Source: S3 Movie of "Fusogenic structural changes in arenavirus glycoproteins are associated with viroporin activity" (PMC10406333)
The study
The authors follow single fluorescent virus particles in live cells to study how arenavirus surface glycoproteins (GPc) work during entry, which happens through acidic endosomes. Much of the work uses HIV-1-based pseudoviruses.

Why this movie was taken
It is a test on a second platform, virus-like particles (VLPs) made from Candid-1 (vaccine strain of Junin virus) Z protein and nucleoprotein, carrying Candid-1 GPc. Nucleoprotein is tagged with YFP (pH-sensitive, dimmer in acid) or mCherry (pH-insensitive reference); particles can carry both tags. The colours appear to be YFP green and mCherry red, so a spot with both looks yellow. The human lung A549 cells are not labelled. VLPs were bound to cells in the cold, then warm medium was added to start entry. Single panel; maximum projections of 4 planes 1.5 µm apart, one every 6 s; printed clock (min:s) 00:00 to 49:54. Scale bar 5 µm. A white arrow marks the particle of interest.

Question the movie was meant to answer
Does the pH inside a single VLP change during entry into a cell, and if so, when and how?

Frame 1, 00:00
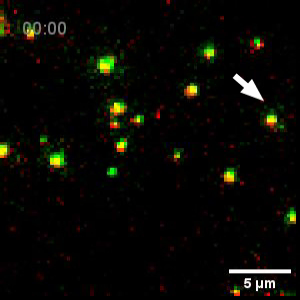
Each spot is probably a single virus-like particle, or a small cluster, in which Candid-1 Z protein lines the inside of a lipid envelope, tagged nucleoprotein fills the interior and GPc studs the outside. GPc binds the host cell, which for Junin virus is known to involve transferrin receptor 1. The cell then takes the particle into endosomes, where acid triggers GPc to fuse the viral and endosomal membranes. Because NP-YFP sits behind the envelope, endosomal acid can dim it only if protons cross into the particle. A fusion pore opening to the neutral cytosol should then restore YFP, while NP-mCherry tracks the particle regardless of pH.

At the start of warming, the arrowed particle carries both tags with strong YFP, as expected for a near-neutral interior before acid exposure, though a single frame gives no calibrated pH. Most bright neighbours also carry both tags, and their slight YFP–mCherry offset in much the same direction probably reflects channel misalignment. A few spots show almost only YFP or only mCherry, probably through uneven tag packaging; an mCherry-only spot is not proof of acidification. The cells are unlabelled, so neither attachment nor uptake can be seen directly, and some particles may be stuck to glass.

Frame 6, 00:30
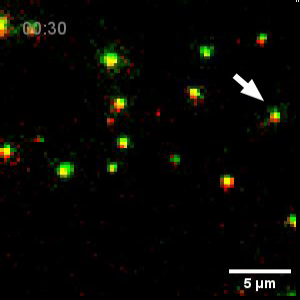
The arrowed particle keeps both tags through the first half minute, and its NP-YFP varies no more than it flickers from frame to frame, so there is no sign yet that acid has reached its interior. That fits a particle still at the cell surface or in a compartment that has not acidified, though these cannot be told apart here.

The particles shift by only a few tenths of a micrometre, in differing directions, so stage drift alone cannot explain it. One bright neighbour moves about 1 µm, mostly in the first 12 s. Such confined motion suggests tethering, probably to a mobile cell membrane, because a free particle this small would diffuse several micrometres between frames. One dim two-tag particle is gone within 6 s, too abruptly to read as entry; it probably detached or left the imaged depth.

One spot I called almost YFP-only now shows mCherry too, so some apparent single-tag particles reflect weak, noisy signal rather than uneven packaging.

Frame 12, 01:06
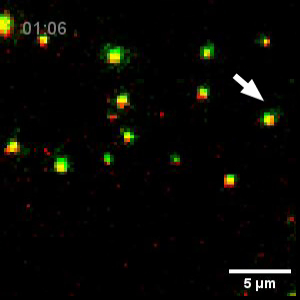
The arrowed particle has not acidified: its NP-YFP dips slightly around 00:48 but is bright again by 00:54, and both tags remain at 01:06. One minute of warming has therefore not visibly lowered its internal pH, leaving it probably at the surface or in a still-neutral early compartment. It shifts about 0.6 µm from its starting place in this interval.

Motion now looks regional. Several particles in one part of the field creep the same way by roughly 0.3–0.6 µm, and the small mCherry-only spot keeps pace with its two-tag neighbour. Meanwhile the arrowed particle moves the opposite way and two others barely shift, so stage drift does not explain it. Neighbouring particles probably ride on the same stretch of moving cell surface or cortex.

A two-tag particle at the field margin fades between 00:48 and 01:06, leaving only weak mCherry. Because mCherry falls too, departure from the imaged volume is likelier than internal acidification.

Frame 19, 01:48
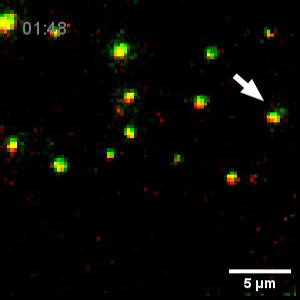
The arrowed particle still has a near-neutral interior as far as these tags can tell: NP-YFP and NP-mCherry both persist through 01:48, with only flicker-sized changes, and it moves about 0.4 µm. Its compartment remains unknown. If it is already in an endosome, acid has not yet measurably reached the nucleoprotein.

The group of particles noted earlier keeps creeping the same way, by roughly 0.4–0.7 µm, and the arrowed particle now heads broadly with them. Another two-tag particle moves about 0.7 µm the opposite way and one hardly moves, so surface or cortical motion still explains this better than stage drift alone.

Two dim spots appear. A YFP-weighted one lasts only from about 01:18 to 01:24, and an mCherry-weighted one is seen beside a two-tag particle by 01:42. Neither replaces a visible particle, so they probably entered the imaged depth rather than fused or acidified. The spot I called mCherry-only shows weak YFP at 01:24, making its single-tag status uncertain.

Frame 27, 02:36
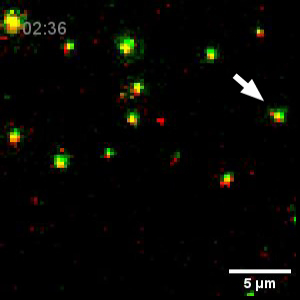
The arrowed particle's interior still shows no acidification: NP-YFP and NP-mCherry both persist through 02:36, with only flicker-sized changes, while it moves about 0.4 µm. Whether it is at the surface or in a compartment remains unresolved.

Elsewhere, a bright two-tag particle drifts almost 1 µm, mostly after 02:06, and is then gone at 02:18, within one 6 s step. Both tags vanish together, so acid quenching of NP-YFP alone cannot explain it. It probably detached or left the imaged depth. Fusion that released nucleoprotein into the cytosol could also remove both signals, but no preceding YFP dip supports that. An mCherry-only spot seen briefly at 02:12 coexists with the particle, so it is not its acidified form.

Members of the creeping group advance about 0.7–1.2 µm, while other particles hardly move. One dim two-tag particle travels about 1.6 µm with reversals, suggesting looser tethering or intermittent transport. A weak particle alternates between mCherry-weighted and two-tag, which is flicker rather than a pH change.

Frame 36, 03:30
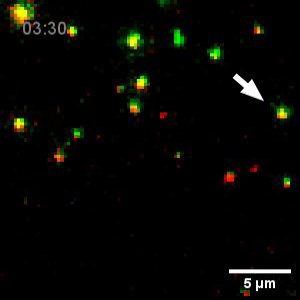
The arrowed particle still shows no internal acidification: NP-YFP and NP-mCherry both persist, and it moves only about 0.4 µm. Another particle, in the creeping group, may be acidifying. Its NP-YFP was dominant at 02:36, weakens unevenly through 03:00–03:12 and is low by 03:24–03:30, while NP-mCherry remains. That selective, sustained loss is what proton entry across the viral envelope would produce, probably in an endosome. YFP bleaching seems less likely, since neighbours stay bright. A second two-tag particle looks mCherry-dominant only at 03:30, which could still be flicker.

A dim, YFP-weighted particle is displaced about 3 µm between 02:54 and 03:00, then nearly stops. At least 0.5 µm/s suits microtubule-motor transport, but detaching and re-binding, or another particle replacing it, could look the same.

At 03:30 a two-tag and two YFP-weighted particles appear abruptly. They probably entered the imaged volume; with sequential channel exposure, fast motion could have hidden their mCherry.

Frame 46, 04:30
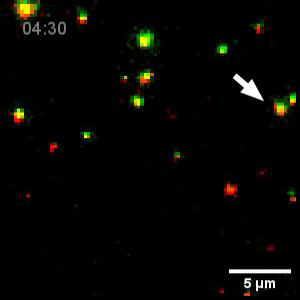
The arrowed particle still shows no lasting acidification: NP-YFP and NP-mCherry both persist, and it looks somewhat more mCherry-weighted at 04:12 and 04:30 but recovers between, at 04:18. A two-tag particle that appears about 1.2 µm away at 04:30 is a newcomer, not a fragment.

Two other particles now look more convincingly acidified inside. One, about 6–7 µm from the arrowed particle, stays mCherry-dominant from 03:30 through 04:30, too long for flicker. The second, across the field, retains mixed YFP until about 04:00, then is almost purely mCherry from 04:12. A neighbour 2–3 µm from it keeps YFP, so the loss is particle-specific, as expected if protons cross each envelope at its own time.

Both also part from the creeping group: the first moves about 1 µm the other way, mostly after 04:00, and the second backtracks about 0.8 µm after 04:18. Probably each rides in its own endosome, though no endosome is labelled.

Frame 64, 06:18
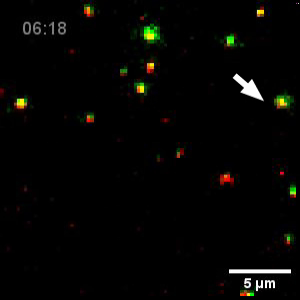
The arrowed particle keeps a near-neutral interior: NP-YFP and NP-mCherry both persist through 06:18, and its brief mCherry-weighted look has not deepened, so it was flicker.

The two acidified particles show no sustained NP-YFP recovery while visible, so neither shows evidence of a fusion pore reconnecting its interior to neutral cytosol. One remains mCherry-dominant, now nearly three minutes. The other travels roughly 3–4 µm, fastest between 04:48 and 05:24 (about 0.1 µm/s), reaching the field margin by 05:42. This far exceeds its neighbours' creep and suggests stop-and-go endosome transport, probably along microtubules. An mCherry spot at that margin at 06:18 may be it returning.

A third particle, next to the brightest YFP-rich spot, may be starting to acidify: its NP-YFP slips by roughly a third from about 05:00 while NP-mCherry changes less, leaving it slightly mCherry-weighted by 06:18.

Most other particles, including the arrowed one, shift 0.4–1.4 µm in broadly the same direction, so stage drift may contribute, and the first acidified particle's rejoining them weakens motion as evidence for its endosome. A very bright two-tag particle creeping toward the margin is gone by 05:42, probably out of view.

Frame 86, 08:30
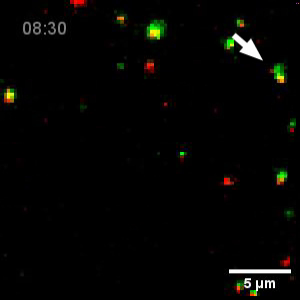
The arrowed particle has probably become motor-driven, while its interior still gives no clear sign of acidification. It barely moves until 08:24, then jumps about 2.5 µm within one 6 s step by 08:30 (at least 0.4 µm/s), well beyond its neighbours' creep. That suggests internalization and endosome transport, although movement along the cell surface remains possible. NP-YFP persists; its stretch beyond NP-mCherry at 08:30 probably reflects motion during sequential exposure, not separation of the nucleoproteins.

A two-tag particle below the brightest YFP-rich spot also travels, covering about 3 µm by 06:42. It skirts that spot at 07:00 and is unresolvable by 07:24, perhaps sharing its compartment.

The third candidate, beside that bright spot, has now probably acidified: its NP-YFP falls slowly and unevenly, then drops to a trace between 08:00 and 08:12, while NP-mCherry remains. This loss takes about three minutes, much slower than in the first two. The first acidified particle regains some NP-YFP, up to about half its starting level around 07:12, but loses it by 07:24; this is too brief to read as a fusion pore. An mCherry-only spot wanders back from the margin until 07:48, supporting the return of the second acidified particle.

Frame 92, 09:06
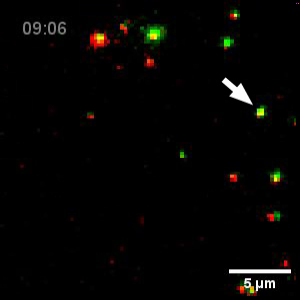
The arrowed particle is now almost certainly being carried by the cell, and its interior still shows no acidification. After barely moving until 08:36, it is displaced about 5 µm by 08:42 (at least 0.9 µm/s), pauses until 08:48, then turns back by about 2 µm by 09:06. A fast run, pause and reversal suits an endosome pulled by opposing microtubule motors; detachment and re-binding could mimic the jump but would not readily explain the slower return. NP-YFP and NP-mCherry stay bright and overlap once the particle slows, supporting motion as the cause of the earlier offset. If it is internalized, transport has started before acid measurably reached the nucleoprotein.

A dim particle elsewhere also moves about 2 µm between 08:36 and 08:42, while most others barely shift, ruling out stage drift. Two acidified particles remain mCherry-dominant, without sustained YFP recovery. A large mCherry-rich object, probably a cluster, travels about 3 µm in from the margin; its YFP history is unknown.

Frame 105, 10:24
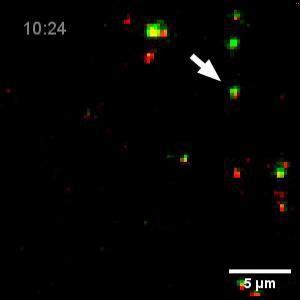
The cell keeps hauling the arrowed particle back and forth, and its interior still shows no lasting acidification. The particle nearly rests until 09:24, runs about 4.4 µm by 09:42, including 2.7 µm in one 6 s step (about 0.45 µm/s), and shifts less until 10:12. It then moves about 3.6 µm by 10:24, mostly in the last 6 s, largely back along its course. Repeated runs, pauses and reversals strengthen the case for an endosome on microtubules, though neither is labelled. NP-YFP stays close to its starting level through 10:12; the tags separate briefly at 10:06 and 10:18, when fast motion between the two exposures explains it better than pH. About two minutes of transport has therefore not visibly acidified the nucleoprotein's surroundings.

Other cargo also reverses: the mCherry-rich cluster swings about 3 µm one way, returns, and leaves the field between 10:00 and 10:12. The two acidified particles remain mCherry-dominant, with no sustained YFP recovery and so no evidence of a fusion pore. An mCherry-only spot appears beside a two-tag particle from about 09:36; because both coexist, it is not that particle's acidified form.

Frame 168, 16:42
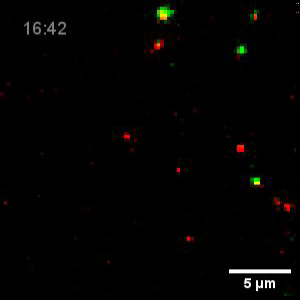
Protons have now probably entered the arrowed particle. Its NP-YFP starts to fall at about 10:36, is down to roughly a tenth of its earlier level by 11:18, flickers back to about half until 11:48, and from 11:54 stays low, with only a trace after 16:00. The sustained loss while NP-mCherry changes little is what acid crossing the viral envelope would produce. Bleaching is unlikely, because a YFP-rich neighbour stays bright throughout. The uneven minute may mean that the envelope leaked protons only gradually, or that the endosome's own pH wavered. The drop comes about two minutes after fast transport began, consistent with uptake first and then endosomal acidification.

The particle is still carried. It shifts about 2.2 µm by 11:24, wanders a net 3.6 µm further by 15:36, then runs about 4.7 µm between 16:06 and 16:24 as an mCherry-only spot, at about 0.25 µm/s. No lasting YFP recovery is seen, so there is no evidence yet of a fusion pore.

A two-tag particle near the field margin also becomes mCherry-dominant by 13:36–14:36, though crowding blurs its identity. A bright two-tag particle that appears there at 15:42 is probably a newcomer, since both mCherry spots remain beside it. The first acidified particle shows no sustained recovery.

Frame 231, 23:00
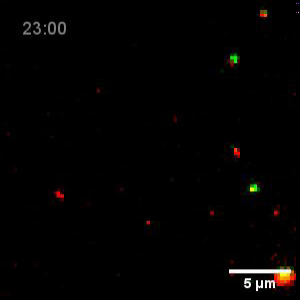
The arrowed particle, which can be followed almost every 6 s, is still acidified inside and still being carried by the cell. It creeps about 3 µm by 18:48, covers nearly 4 µm in the next 24 s (about 0.16 µm/s on average), continues more slowly until 20:24, then turns back and moves about 3–4 µm by 22:00. Continued stop-and-go motion with a reversal fits an endosome on microtubules. NP-mCherry stays clear while NP-YFP shows only faint flickers that never last, so there is still no evidence of a fusion pore reconnecting the interior to neutral cytosol.

The first acidified particle regains slight YFP around 17:06–17:48 and again near 22:12 but reverts, which is flicker rather than fusion. Its YFP-rich neighbour loses both tags between 19:30 and 19:54 and regains both by 20:06, suggesting a focus change, not acid.

A large cluster at the margin, mCherry-rich at 17:48, has a strong two-tag core by 22:00–23:00. Interior re-neutralization is possible, but movement into view or focus, or mixed particles, explains this equally well.

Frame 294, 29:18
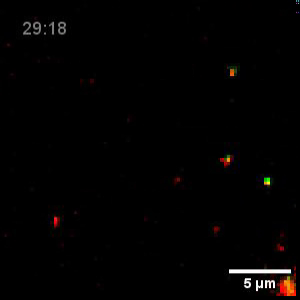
The arrowed particle is still acidified inside and mobile, and it can be followed without a long break through this interval. It creeps about 1.4 µm by 25:06, steps back roughly 1.6 µm by 26:12, then reverses again and slows, ending about 2 µm from its 23:00 position. NP-mCherry persists and no lasting NP-YFP returns, so there is still no sign of a fusion pore after some 17 minutes in acid.

The first acidified particle shows faint NP-YFP more often between 26:00 and 29:18, with one brighter flash at 27:30, but it falls back to almost nothing between these moments and mostly stays below a third of its starting level. A passing change in endosome pH or flicker explains this better than a lasting fusion pore.

A formerly YFP-rich particle farther along the field has been dimming in YFP since about 19:00 and is at roughly 40% of its earlier level by 29:00, while its mCherry grows more visible. Slow proton entry is possible, but so gradual a change, unlike the one-minute loss in the arrowed particle, could also involve focus or bleaching. The YFP-rich neighbour of the first acidified particle almost loses both tags at 24:00 and recovers them by 24:12, again suggesting a focus change.

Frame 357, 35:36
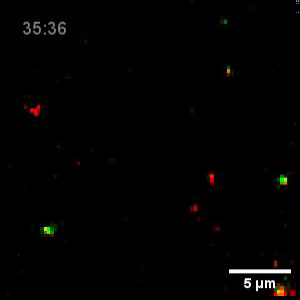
The arrowed particle has probably opened a fusion pore. Its NP-YFP is still absent at 32:30, reappears within a single 6 s step at 32:36 at close to its level before acidification, and stays strong through 35:36. The return comes on the same compact mCherry-bearing spot, which the arrow marks again from 32:00 and which moves less than 1 µm during the step. So abrupt and lasting a return suggests that acid-triggered GPc joined the viral and endosomal membranes, letting neutral cytosol reset the interior about 21 minutes after acidification. In work on Lassa pseudoviruses the same YFP return marks small fusion pores, and the wait from acidification averaged about 8 or 18 minutes depending on the LAMP1 receptor [PMC9410554]. A sudden neutralization of the endosome could also restore YFP, but neighbours' acidified interiors do not recover with it.

The nucleoprotein does not burst away: NP-mCherry is still clear just after the step. It then begins to fade, by about a third by 35:36, while the first acidified particle's mCherry holds, so slow loss through the pore is possible. A separate mCherry-only spot enters from the margin about 12 µm away and is not a swapped partner.

The first acidified particle shows only brief YFP flickers, near 32:12–32:48, and is otherwise mCherry-dominant, arguing against lasting fusion. The slowly dimming particle has now faded in both tags, so leaving the imaged depth is likelier than acid alone.

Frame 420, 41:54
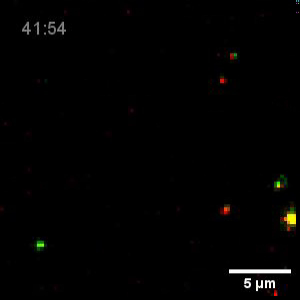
The arrowed particle keeps its recovered interior: NP-YFP shows through 41:54, over nine minutes after its return, although it is weaker than at first. That persistence supports a fusion pore to neutral cytosol over a passing pH swing, though lasting endosome neutralization remains possible. Meanwhile NP-mCherry keeps falling gradually, to roughly half its pre-recovery level by 40:00–41:54. The first acidified particle's NP-mCherry stays about level over the same minutes, so general bleaching does not explain it. Nucleoprotein may be leaving slowly through the pore, but a slow shift out of focus would also dim both tags. Because YFP is close to the display limit early on, the apparent lead of mCherry loss over YFP loss may be exaggerated. What remains still travels as one compact spot.

The cell still moves it: it shifts little until 37:42, travels about 3 µm by 39:48, then reverses by 4–5 µm, ending 1.3 µm from its start. Probably the remaining nucleoprotein is still held by the Z layer on a fused endosome's membrane.

The first acidified particle stays mCherry-dominant with only flickering YFP, further weakening any partial-fusion reading for it. A very bright two-tag object at the margin from about 39:54 is probably a cluster moving into view, since its pH history is unseen.

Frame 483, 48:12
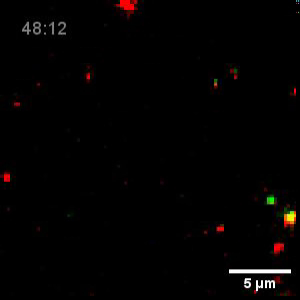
The arrowed particle is losing both nucleoprotein signals. NP-mCherry, which had been fading for about ten minutes, falls to a trace by 43:06 and afterwards only flickers, with faint returns around 45:30 and 46:18. NP-YFP outlasts it: still clear at 43:06, it drops by 44:00, partly rebounds around 45:00 and is barely visible from 47:12 to 48:12. Nucleoprotein may be escaping through the fusion pore and diluting in the cytosol, which would fit a slow, two-tag loss. Drift out of the imaged depth could look the same. Acid alone would spare NP-mCherry, although with that reference already faint, renewed acidification cannot be excluded. The spot moves about 3.3 µm by 44:00, then nearly rests.

The first acidified particle stays mCherry-dominant, with its NP-mCherry undimmed until about 46:00, and it shows no lasting re-neutralization. Its YFP-rich neighbour also keeps its YFP, so general bleaching is an unlikely cause of the arrowed particle's loss.

An mCherry-rich cluster travels about 5 µm in from the margin by 43:54, lingers about three minutes, then returns by 48:12. Such a reversal fits motor transport; its unseen YFP history leaves acidification unproven.

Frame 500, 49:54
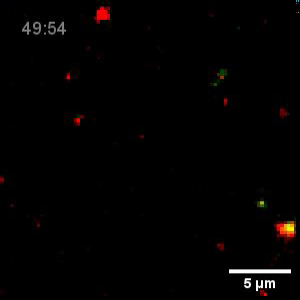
The arrowed particle's last traces are now lost. Its presumed spot shows only faint, jittery NP-YFP until 49:18 and cannot be found by 49:36. Nucleoprotein release through a widened fusion pore would end this way, but so would leaving the imaged depth. A weak mCherry spot nearby at 49:54 is probably separate, since a similar one coexisted with it at 48:12. The best reading for this particle remains a neutral interior, then acidification, then probable fusion with neutral cytosol.

Elsewhere, an mCherry-rich object backs off to nearly 4 µm from the two-tag cluster, then closes in from 49:00 and overlaps it by 49:54. Endosomes may be converging or fusing, though projection can superimpose them.

The YFP-rich particle dims after 49:00, is faint at 49:36 and partly recovers with visible mCherry by 49:54. Focus change is plausible, but early acidification cannot be excluded. The mCherry-rich cluster leaves and returns at the margin, so transport continues.

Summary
GPc holds a virus-like particle on the cell and, after uptake, drives fusion in an acidic endosome. The tagged nucleoprotein reports two steps: NP-YFP dims if protons cross the envelope, and recovers if a fusion pore opens to neutral cytosol, while NP-mCherry marks the particle regardless of pH.

The arrowed particle kept both tags and crept until 08:24. The cell then hauled it in runs and reversals, up to about 5 µm in 6 s, probably in an endosome on microtubules, though neither is labelled. NP-YFP fell unevenly between about 10:36 and 11:54 and stayed low or absent until 32:30. It returned within one 6 s step at 32:36, to near its starting level, which suggests fusion. The nucleoprotein stayed one compact spot, but NP-mCherry then faded gradually to a trace by about 43:06. NP-YFP weakened later, mostly from 43:00, with the last faint sign at 49:18.

Other particles lost NP-YFP at their own times and speeds: two by 03:30–04:12, and one slowly from about 05:00 to 08:12, while a bright neighbour kept it.

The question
Yes, for the arrowed particle. Its interior probably acidified about 10.5–12 minutes after warming: NP-YFP fell to about a tenth or less of its earlier level while NP-mCherry remained and a neighbour stayed YFP-rich. It then probably returned to near-neutral at 32:36, about 21 minutes later, and NP-YFP persisted for more than nine minutes.

The particle can be followed nearly every 6 s between the two changes, and the arrow marks it at both, so a swap of identity is unlikely. Sudden endosome neutralization could still mimic the return. The signals are uncalibrated and sometimes reach the display limit, so direction and timing can be read but not pH values. Uptake and fusion are inferred, and only one particle shows the full sequence.

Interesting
1. Fast transport began about two minutes before NP-YFP fell. Either the endosome was still near-neutral, or protons crossed the envelope slowly, perhaps helped by GPc. Moderately sure of the order, unsure of the cause. Add an external pH sensor and endosome markers, and compare GPc mutants or another glycoprotein.

2. An early-acidified particle stayed mostly mCherry-dominant from 03:30 to the end, with only passing NP-YFP. Acidification may therefore not be enough for fusion; too little GPc or an unsuitable endosome are possible reasons. Fairly sure of the pattern. Score many particles with a membrane-mixing dye, with and without a fusion inhibitor, and raise endosomal pH at the end to check that YFP still works.

3. After the abrupt NP-YFP return, NP-mCherry dimmed over about ten minutes instead of vanishing at once, while the early-acidified particle's NP-mCherry held. Z may hold most nucleoprotein behind a small pore and let it go slowly. In Lassa pseudoviruses a free mCherry label can leave at once, with a delay, or not at all after YFP returns [PMC9410554]; here mCherry is attached to nucleoprotein. Fairly sure of the gradual fade, low confidence in release, because focus loss fits too. Image deeper volumes, swap the tags and label Z.

